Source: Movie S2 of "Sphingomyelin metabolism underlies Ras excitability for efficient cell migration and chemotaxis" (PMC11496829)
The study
The authors use drugs that interfere with sphingomyelin metabolism in Dictyostelium discoideum amoebae and examine Ras signalling at the cell membrane, cell motility and chemotaxis. Fendiline, the main drug, inhibits acid sphingomyelinase, the enzyme that degrades sphingomyelin into ceramide.

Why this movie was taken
It is part of a test of whether the amount of Ras matters in fendiline-treated cells. The cells carry extra RasG (overexpression), were cultivated with fendiline and then starved. Green is RBD-Raf1-GFP, a reporter that binds active Ras (Ras-GTP). In these confocal assays cells are generally treated with latrunculin A, which blocks actin polymerization, and with caffeine; the caption does not repeat this. Single panel with several cells. The printed clock (min:sec) runs from 00:00 to 09:50 over 60 frames, so about 10 s per frame (the methods state acquisition every 5 s for 30 min). Scale bar 10 µm.

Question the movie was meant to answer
How is the active-Ras reporter distributed in these cells, and how, if at all, does its distribution change over time?

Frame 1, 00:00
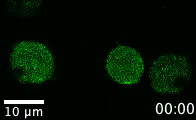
These starved Dictyostelium amoebae carry RBD-Raf1-GFP, which sits in the cytosol until Ras at the plasma membrane is loaded with GTP, then binds it there. A bright stretch of membrane therefore reports locally active Ras. In other work, Ras in such cells is excitable, and Ras-GTP waves travel around the membrane even with latrunculin, without a chemoattractant gradient and without PIP3 (PMC6432713). GEFs and positive feedback probably ignite a patch, and GAPs and slower inhibition extinguish it. Fendiline should change the sphingomyelin-ceramide balance; in mammalian cells it depletes plasma-membrane phosphatidylserine and is used to disturb K-Ras anchorage (PMC8244928). Extra RasG tests whether a larger Ras supply changes that outcome.

The cells are round, about 10 µm across and without pseudopods, as expected if latrunculin has removed the actin network. Caffeine, if present, would limit cAMP relay and also favour spontaneous Ras waves, for which such assays add it (PMC6432713). Most reporter is cytosolic, filling the cell bodies with no continuous rim, so most of the membrane holds little detectable Ras-GTP. The exception is the middle cell, where a short arc of membrane, some 2-3 µm long, is enriched: probably a small active-Ras domain. The dark indentations in its two neighbours are probably vacuoles that exclude the reporter. One frame cannot show whether the arc is growing, moving or fading.

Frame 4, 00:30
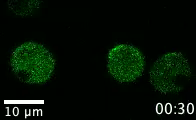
The middle cell is switching Ras on and off at separate membrane sites within tens of seconds. Its original arc persists at 00:10, when a second stretch of about 2 µm appears on the side facing its neighbour. By 00:20 the first arc has gone, the second is weakening, and a third, faint stretch of about 2 µm has lit on the upper membrane. By 00:30 this third site is a bright arc of 5-6 µm, roughly opposite the first.

The fading probably means that GAPs returned local Ras to its GDP form and RBD-Raf1-GFP was released to the cytosol, though a patch could also slip out of the confocal plane. The third site is probably a fresh ignition. It appears while the second is still visible, with unenriched membrane between them, and travel would need about 8 µm in 10 s. In the study's untreated control cell, a domain circles at only about 6-8 µm/min.

The right-hand cell gains a faint patch of about 3 µm on its upper membrane at 00:30, while the far-left cell shows none beyond noise. So Ras excitability persists in at least one fendiline-treated cell and probably two, as small, brief domains.

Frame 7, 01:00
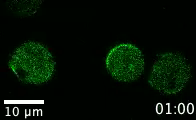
The middle cell's active-Ras domain is now spreading rather than flickering. Its arc lengthens from about 5-6 µm at 00:30 to about 11 µm, over a third of the circumference, by 01:00, advancing at both ends by roughly 5-7 µm/min each while the original stretch stays bright. That is what positive feedback recruiting neighbouring Ras would produce, with GAPs not yet extinguishing the older part. Extra RasG may help sustain such a large domain, but this movie alone has no comparison.

The neighbour to its right strengthens its upper patch, about 4 µm long and clearest at 00:40, then nearly loses it by 00:50-01:00. The far-left cell ignites last: the membrane beside its vacuole is at most doubtfully enriched at 00:50 and carries a clear arc of about 2 µm at 01:00. A thin cytosolic layer squeezed there could contribute, but the sudden gain suggests recruitment. The cells fire at different times, favouring spontaneous local excitation over a shared signal.

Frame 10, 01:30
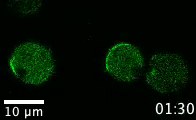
The middle cell's Ras domain has moved from rapid spreading to near-steady persistence. Its arc stays at about 10 µm, but the lower end creeps 1-2 µm farther along the membrane while the opposite end weakens slightly. Activation at one edge and GAP-driven loss at the other would produce such a slow drift, although 30 s is too short to call it a travelling wave.

The far-left cell's patch strengthens and extends past the vacuole onto membrane backed by thick cytosol, which favours reporter recruitment over a squeezed cytosolic layer. A second, weaker site on its lower membrane is enriched at 01:10-01:20 and faint by 01:30, so a stable and a transient domain coexist in one cell.

A reporter-free space opens at the middle cell's edge facing its neighbour, while the neighbour's vacuole disappears. These are probably contractile vacuoles filling and emptying, unless they crossed the focal plane. The neighbour's internal bright spot at 01:30 appears in one frame only and remains unexplained.

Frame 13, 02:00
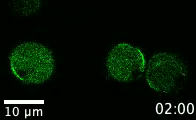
The middle cell extinguishes its large Ras domain almost at once, then activates the opposite membrane. Its arc of 10-12 µm is reduced to a remnant of about 2.5 µm at 01:40. Faint enrichment on the side facing its neighbour at 01:50 becomes a sharp arc of 5-6 µm by 02:00. Such broad loss suggests inhibition or GAP activity catching up along the whole domain rather than erosion from one end, so the "near-steady" phase I described was only a brief plateau. The weaker membrane between remnant and new arc favours fresh ignition over travel, perhaps helped by release of reporter or a shared limiting factor.

The far-left cell behaves differently. Its patch widens to 6-7 µm at 01:40, then is about 4 µm again by 02:00, with both ends about 2 µm farther along the membrane in the same direction than at 01:30, roughly 4 µm/min overall. That is travelling-wave behaviour, with activation ahead and delayed inactivation behind. The right-hand cell gains a faint arc of about 4 µm on its lower membrane at 02:00, too new to judge.

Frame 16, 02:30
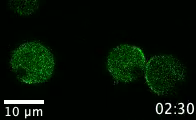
The far-left cell's Ras wave is dying as its rear catches up with its front. The leading end creeps about 2-3 µm farther along the lower membrane, while activity behind it is lost over roughly 5 µm, leaving only a small enriched spot by 02:30. Inactivation, probably by GAPs, is therefore outpacing new ignition.

The middle cell's domain also shifts: it loses the end nearest the vacuole by 02:20, stays brightest at the other end, then weakens while reaching slightly farther around the upper membrane. This suggests a short wave moving away from its neighbour.

The right-hand cell is in the opposite phase. Its weak arc proves real, sharpening at 02:10 and reaching 5-6 µm at 02:20, when a second, fainter stretch lights beyond the place where the two cells meet. By 02:30 the gap is filled and one domain of about 11 µm spans both, so this growth is probably partly a merger of two ignitions. Overlapping membranes could add signal at the contact, but the arc began lower down before the cells visibly touched, so contact probably did not ignite it. Its faintness may partly reflect this cell's lower reporter level.

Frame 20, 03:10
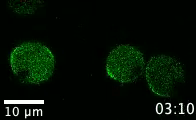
The middle and far-left cells extinguish one round of Ras activity and ignite the next at distant membrane sites. The middle cell's domain near its neighbour shrinks to a spot by 02:50. By 03:00 it has gone, and a strong arc of about 4 µm appears on the opposite side. Half a circumference in 10 s is too far for wave travel, so this is probably fresh ignition. It lies on membrane that hosted the large domain until about 01:40, suggesting that any local refractoriness there has passed.

The far-left cell's remnant vanishes by 02:50. After a quiet period it shows two separate arcs, each 4-5 µm, on opposite upper flanks at 03:10, so one domain does not prevent a second.

The right-hand cell's domain becomes a wave: its front advances about 2 µm toward the lower membrane while its rear loses about 5 µm near the neighbour. Its enrichment remains at 03:00 after a gap opens between the cells, arguing against membrane overlap as its source.

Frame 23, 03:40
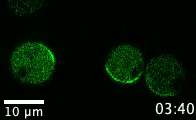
The middle cell spreads its new Ras domain almost entirely in one direction. Its outer end stays fixed while the other runs under the cell toward the neighbour, lengthening the arc from about 4-5 to 12 µm. Most of this gain comes in the first 20 s, with the front covering about 6 µm, or 18 µm/min, and then nearly stalling. The front probably meets excitable membrane on one side and inhibited membrane on the other. It is two to three times faster than a domain circles the study's untreated control cell, so a second ignition merging with the arc is possible.

The far-left cell resolves its two domains into one. The left arc retreats upward and is largely lost by 03:30, while the right one brightens and lengthens to 6-7 µm by 03:40, perhaps because they compete for a limiting activator or reporter.

The right-hand cell's wave front keeps advancing along its lower membrane, about 2.5-3 µm in 30 s. Behind it, the neighbour-facing membrane enriches again, so that by 03:30 a faint domain spans about 12-13 µm, nearly two-fifths of the circumference. This rear part then fades, leaving the lower 7-9 µm enriched at 03:40. The membrane behind a passing front is therefore not always refractory.

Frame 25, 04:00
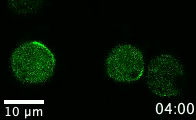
The middle cell's Ras domain collapses from its origin toward its front. At 03:50 its outer end is still bright while the underside has dimmed; by 04:00 both are lost, leaving a bright arc of about 3 µm beside the vacuole, facing the neighbour. This remaining front advances only about 1.5 µm in 20 s. The loss is therefore not a tidy sweep from the rear: inactivation, probably by GAPs with slower inhibition, overtakes most of the domain almost together, leaving the most recently ignited membrane active longest.

The far-left cell, in the opposite phase, spreads its domain from about 7 to 9 µm. Nearly all the gain, about 2 µm toward the top, comes in the first 10 s. Its brightest part then shifts from the older end to this leading end, as expected if a wave is beginning to travel. Its vacuole also shrinks from view, probably by discharging.

The right-hand cell also loses a large domain almost at once: nearly all of its long arc fades by 03:50, leaving a weak patch on the lower membrane at 04:00.

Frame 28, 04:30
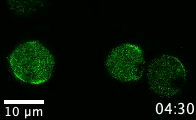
All three cells now replace a fading Ras domain with one elsewhere on the membrane. The far-left cell first behaves as a wave: its rear loses about 5 µm by 04:10, while its front advances only about 1 µm across the top by 04:20. Before that remnant fades, the lower-left membrane ignites, so the old site need not be extinguished first. By 04:30 two bright lower arcs, each 3-4 µm and narrowly separated, dominate. The brighter one appeared within 10 s, either as a separate ignition or as a fast spread with patchy activation.

The middle cell's arc beside the vacuole thins and reaches slightly up the side facing its neighbour, then fades as an upper arc appears at 04:20 and grows to about 4 µm. Its vacuole enlarges.

The right-hand cell holds two domains at 04:10: its lower patch, about 4 µm, and a new thin arc of about 3 µm on the upper outer membrane. The lower one fades, while the upper dims at 04:20 and by 04:30 is a longer arc reaching down the outer flank. The near-coincident switches are probably chance, given the earlier asynchrony.

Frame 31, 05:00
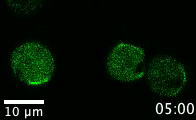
The far-left cell is reduced from two Ras domains to one. Its left arc first climbs the flank to about 6-7 µm at 04:40, then is lost entirely by 04:50, while the lower arc stays anchored and lengthens from about 3.5 to 5 µm. As at 03:40, one domain gains as another collapses. Reporter or activator freed from the left may feed the survivor, though one cell cannot separate that from coincidence. Their separate fates favour two ignitions over one patchy domain at 04:30.

The right-hand cell's arc behaves as a wave: its front moves about 2 µm down the outer flank while its upper rear fades over roughly 5 µm. A faint lower arc appears at 04:50, either a new ignition or patchy activation ahead.

The middle cell's upper domain spreads away from its neighbour, then dims, remaining brightest at the leading end. A second site of about 2 µm lights up below the vacuole at 04:50. It is brighter than the cytosol, so probably reflects recruitment, although the vacuole's crowding makes this less certain.

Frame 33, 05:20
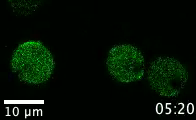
The far-left cell switches its active Ras from one pole to the other. Its lower domain first loses the end toward the right flank, shrinking from about 5.5 to 3.5-4 µm at 05:10 and dimming, and is gone by 05:20, when an arc of about 5 µm marks the top. The flanks show no travelling patch, so this is probably fresh ignition. Reporter released from below may help reveal it. The top last held a clear domain around 04:20, so any refractoriness there probably lasts no longer than about a minute.

The middle cell loses its upper domain, which still covers about 3 µm at 05:10 and has faded by 05:20. Its lower site weakens but survives as the vacuole becomes less distinct, making simple crowding by the vacuole a less likely explanation.

The right-hand cell loses activity along its outer flank while a weak lower arc persists, consistent with its wave continuing downward, although a separate ignition remains possible. A vacuole also enlarges beside that flank.

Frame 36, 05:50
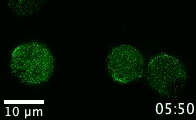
All three cells again move active Ras to new membrane, by different routes. The far-left cell first strengthens its upper domain and shifts it about 1.5 µm across the top by 05:30. By 05:40 it has two small domains, one near the top and one on the upper left flank. By 05:50 only the flank survives, as an arc of about 3 µm. A faint enrichment reached toward that flank at 05:30, so the domain may have split as its middle was inactivated, although separate ignition fits too.

The middle cell loses the site below its vacuole by 05:30 as its bottom membrane becomes enriched. That arc dims, then brightens and reaches about 2 µm farther from the neighbour by 05:50, suggesting renewed activation at its leading end.

The right-hand cell's lower arc shrinks to a spot and disappears by 05:40, while a thin arc appears at the opposite pole and spreads along the upper membrane. This is probably fresh ignition. The cell also shifts upward and its lower side becomes reporter-poor, so a vacuole or focus change may contribute to the lower loss.

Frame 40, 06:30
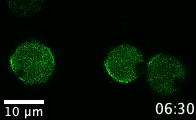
The middle cell rebuilds a large Ras domain by spreading it mainly in one direction again. Its lower arc holds at about 3-4.5 µm until 06:10, reaches about 8 µm by 06:20 and about 10 µm by 06:30, climbing the flank away from its neighbour while the other end moves only about 1 µm. The outer front covers about 3 µm in the first 10 s and little more than 1 µm in the next. Fast advance that then slows repeats the 03:10-03:40 behaviour, which favours positive feedback running into excitable membrane on one side only. A vacuole expands on its opposite side, probably a contractile vacuole filling.

The far-left cell's domain behaves as a wave: it dims at 06:00, rebrightens at 06:10 and slides about 2-3 µm down the flank by 06:30, shrinking to a short arc. On the far side a fresh arc of about 4 µm ignites, perhaps faintly begun at 06:20.

The right-hand cell keeps only weak upper activity, which contracts toward its neighbour. Reporter refills much of its lower cytosol by 06:10 without a lower patch returning, so that loss was probably genuine inactivation.

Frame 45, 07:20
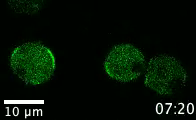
The far-left cell now sustains two active-Ras domains with different behaviour. The right one brightens at 06:40 and stays anchored as an arc of about 5-6 µm. The left one reverses its downward slide, climbs about 3 µm by 07:00, then weakens to a short upper arc. Their coexistence for about 50 s shows that any competition for activator or reporter is not strictly winner-takes-all.

The middle cell extends its domain about 2 µm toward the vacuole at 06:40, then loses most of the underside between 06:50 and 07:00. The outer flank keeps an arc of about 4-5 µm, which fades and shortens by 07:20. Here the membrane ignited last, near the vacuole, switches off before the flank, so recency alone does not set survival, as my 04:00 note implied.

The right-hand cell's upper activity peaks briefly at 06:40, then disappears. A weak arc of 2-3 µm emerges lower on its neighbour-facing side by 07:10-07:20, probably a new ignition. The faint outer rim beside its enlarging vacuole may just be squeezed cytosol.

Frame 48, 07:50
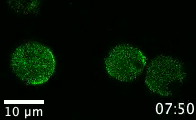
The far-left cell again exchanges one active-Ras domain for another while keeping two at once. The upper-left arc is lost by 07:30 as the bottom membrane, perhaps faintly enriched at 07:20, ignites as an arc of about 3 µm. This arc reaches about 5 µm by 07:50, extending mainly toward the right-hand domain. That older domain slides about 1 µm down the flank by 07:40, then dims along its length. The membrane between them stays weaker, so they have not clearly merged. Positive feedback probably sustains the new domain while inactivation begins to weaken the old one; released reporter may help.

The middle cell's outer arc persists until 07:40 and nearly fades by 07:50. Meanwhile, membrane beside its shrinking vacuole ignites and spreads upward to about 3-4 µm. The extension past the vacuole favours recruitment over squeezed cytosol, and the overlap shows that the old domain need not disappear first.

The right-hand cell's neighbour-facing arc, 2-3 µm long, brightens at 07:30 and by 07:40 lies about 2 µm farther toward the lower membrane, where it holds. Both ends move the same way, so this is probably a short Ras wave, although the cell's weak signal leaves some doubt. Its vacuole remains large.

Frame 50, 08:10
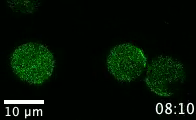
The far-left cell switches off both active-Ras domains, and this time nothing replaces them at once. By 08:00 its bottom arc shrinks to a weak patch of about 2 µm, while its right-hand domain loses about 2 µm from the lower end but stays sharp above. By 08:10 neither is detectable and the reporter is almost evenly cytosolic. GAPs and slower inhibition probably outpace ignition all around this plane. The newer bottom domain shrinks first, so recent ignition does not by itself protect a domain.

The middle cell's arc facing its neighbour is patchy at 08:00, then forms a continuous stretch of about 4-5 µm. It persists after the adjacent vacuole disappears, probably by discharging, which confirms recruitment over squeezed cytosol. Its outer domain is lost.

The right-hand cell's activity extends from its neighbour-facing side onto the lower membrane. At 08:00 the lower stretch is the brighter, about 3 µm long, with patchy enrichment linking it to the older arc; by 08:10 it is 4 µm. This fits its wave continuing downward, perhaps with a new ignition ahead. The arc reaches beyond the vacuole, so crowding alone is unlikely to explain it.

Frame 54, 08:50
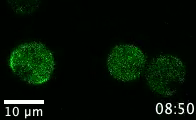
The far-left cell reignites Ras almost where its bottom domain went out. After that site was undetectable at 08:10, a faint spot at 08:20, within about 1-1.5 µm of it, brightens at 08:30 and forms an arc of about 3 µm by 08:50, reaching slightly toward the right flank. Ras-GTP below detection may have reseeded positive feedback, or local refractoriness may be short; this plane cannot separate them. A second domain ignites on the left flank at 08:40 and reaches about 4 µm by 08:50. A vacuole opens between them, but both arcs extend onto membrane backed by cytosol, favouring recruitment.

The middle cell's arc spreads from a nearly fixed end. By 08:20 its leading end reaches about 3 µm farther toward the top, roughly 20 µm/min, while the end facing the neighbour yields at most about 1 µm, so the arc lengthens to about 7 µm. It then loses its leading part by 08:40 and disappears by 08:50, so inhibition overtakes the newest membrane first.

The right-hand cell's domain first lengthens to about 8 µm along its neighbour-facing and lower membrane at 08:20. It then contracts to a 3 µm lower arc by 08:30 and is lost by 08:40. Its vacuole remains, so this loss probably reflects Ras inactivation.

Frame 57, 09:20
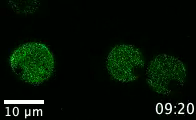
The far-left cell loses both Ras domains nearly together as a weaker one emerges elsewhere. At 09:00 both arcs are bright, about 3.5 and 4.5 µm long. At 09:10 the bottom one still covers about 3 µm in the same place, while the left one stays in place and dims. By 09:20 the bottom arc has gone and only a small left spot remains. Fading in place suggests that GAPs and slower inhibition overtake each domain whole rather than sweeping along it. The upper-right membrane, faintly enriched at 09:10, carries a thin, weak arc at 09:20, little above the noise. If real, this is probably separate ignition, since the flank between shows no travelling patch; released reporter may help reveal it.

The right-hand cell makes a brief domain of 2-3 µm on its upper outer flank, clear at 09:00-09:10 and weak by 09:20. Its vacuole lies lower, so squeezed cytosol is an unlikely cause.

The middle cell shows no convincing Ras domain while a vacuole, probably contractile, opens toward its neighbour.

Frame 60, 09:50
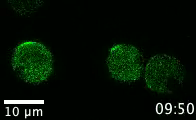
The far-left and middle cells ignite new Ras domains as the movie ends, so excitability is not exhausted. The far-left cell loses its weak upper-right enrichment and left spot by 09:30, when about 3 µm of its upper-left membrane lights up. This site brightens at 09:40, its peak shifting about 1 µm toward the top, then extends at both ends to about 6 µm by 09:50. It began between the two lost sites, several micrometres from either, with unenriched membrane at its place the frame before. Fresh ignition with renewed positive feedback is therefore likelier than travel.

The middle cell is evenly cytosolic after its vacuole disappears at 09:30, then forms a 2-3 µm arc on its upper outer membrane within the last 10 s. The right-hand cell brightens over about 6 µm facing its neighbour at 09:40. By 09:50 this is mostly lost and a weaker stretch of 2-3 µm lies lower down, either a short wave or two sites.

Overall, most reporter stays cytosolic while small active-Ras domains ignite, sometimes travel and die asynchronously. Whether extra RasG causes this activity cannot be judged from these cells alone.

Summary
RBD-Raf1-GFP moves from the cytosol to membrane where Ras is GTP-loaded, so each bright arc marks a local active-Ras domain. The three analysable RasG-overexpressing, fendiline-treated cells stay round, and most of their reporter remains cytosolic. From 00:00 the middle cell ignites small domains, and one spreads to about 11 µm by 01:00. It collapses around 01:40 and is replaced on the opposite side by 02:00. Some domains travel, as in the far-left cell at 01:30-02:00, some spread from a fixed end (middle cell, 03:10-03:40), and others fade in place. The far-left cell often holds two domains, notably at 06:30-07:20. Quiet intervals last up to about a minute (far-left cell, 00:00-00:50; middle cell, 08:50-09:40), and new arcs still form at 09:50. The right-hand cell's domains are generally fainter, perhaps because it contains less reporter, yet one reaches 12-13 µm at 03:30. Positive feedback through GEFs, opposed by GAPs and slower inhibition, would explain this behaviour, but the movie shows only the reporter.

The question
The reporter is mostly cytosolic, with one or sometimes two enriched membrane arcs per cell in roughly two-thirds to four-fifths of frames, typically 2-6 µm and up to 12-13 µm long. The arcs appear, spread, sometimes travel, and vanish over tens of seconds to about a minute or two, then reappear elsewhere. A given site usually stays on for only about 20 s, at most 100 s. The cells are not detectably synchronised. The movie answers this descriptive question clearly: 00:30-01:00 shows ignition and spreading, 01:30-02:00 collapse and travel, 05:00-05:20 a pole-to-pole switch, and 07:20 coexisting domains.

It only partly serves the study's test. In the companion movies, most fendiline-treated cells not said to carry extra RasG show few or no arcs, but at least two have clear, recurrent ones. The untreated control cell and sphingomyelinase-treated cells carry stronger, often longer arcs that circle more persistently. The present cells lie between, which suggests that extra RasG may raise activity without restoring full waves. With three cells here, few elsewhere, differing reporter levels and no matched control in the same movie, it cannot show that RasG did so.

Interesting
First, a new domain often appears as an old one fades, sometimes at the opposite pole (far-left cell, 05:00-05:20). Domains may compete for reporter or a limiting activator. Confidence is low: cytosolic reporter falls little, if at all, when arcs are large, and coexistence at 07:20 and simultaneous loss around 09:20 limit the idea. Optogenetically igniting one site while measuring others, across reporter levels, would test it.

Second, large domains sometimes collapse almost together (middle cell, 01:40 and 03:50-04:00; right-hand cell, 03:50), rather than being swept away from the rear. Inhibition may spread faster than activation. Confidence is moderate, since 10 s sampling and one plane could hide a fast wave. Faster volumetric imaging and RasGAP mutants would help.

Third, reporter-free spaces repeatedly open and close over tens of seconds to minutes, probably contractile vacuoles cycling; in cells kept in water these last about 30-120 s (PMC7262877). Domains sometimes ignite beside them (middle cell, 04:50 and 07:50), perhaps through local membrane changes. Confidence in any link is low, because many domains form elsewhere. Co-imaging a contractile-vacuole marker, a membrane marker and RBD, then changing osmolarity, would test it.

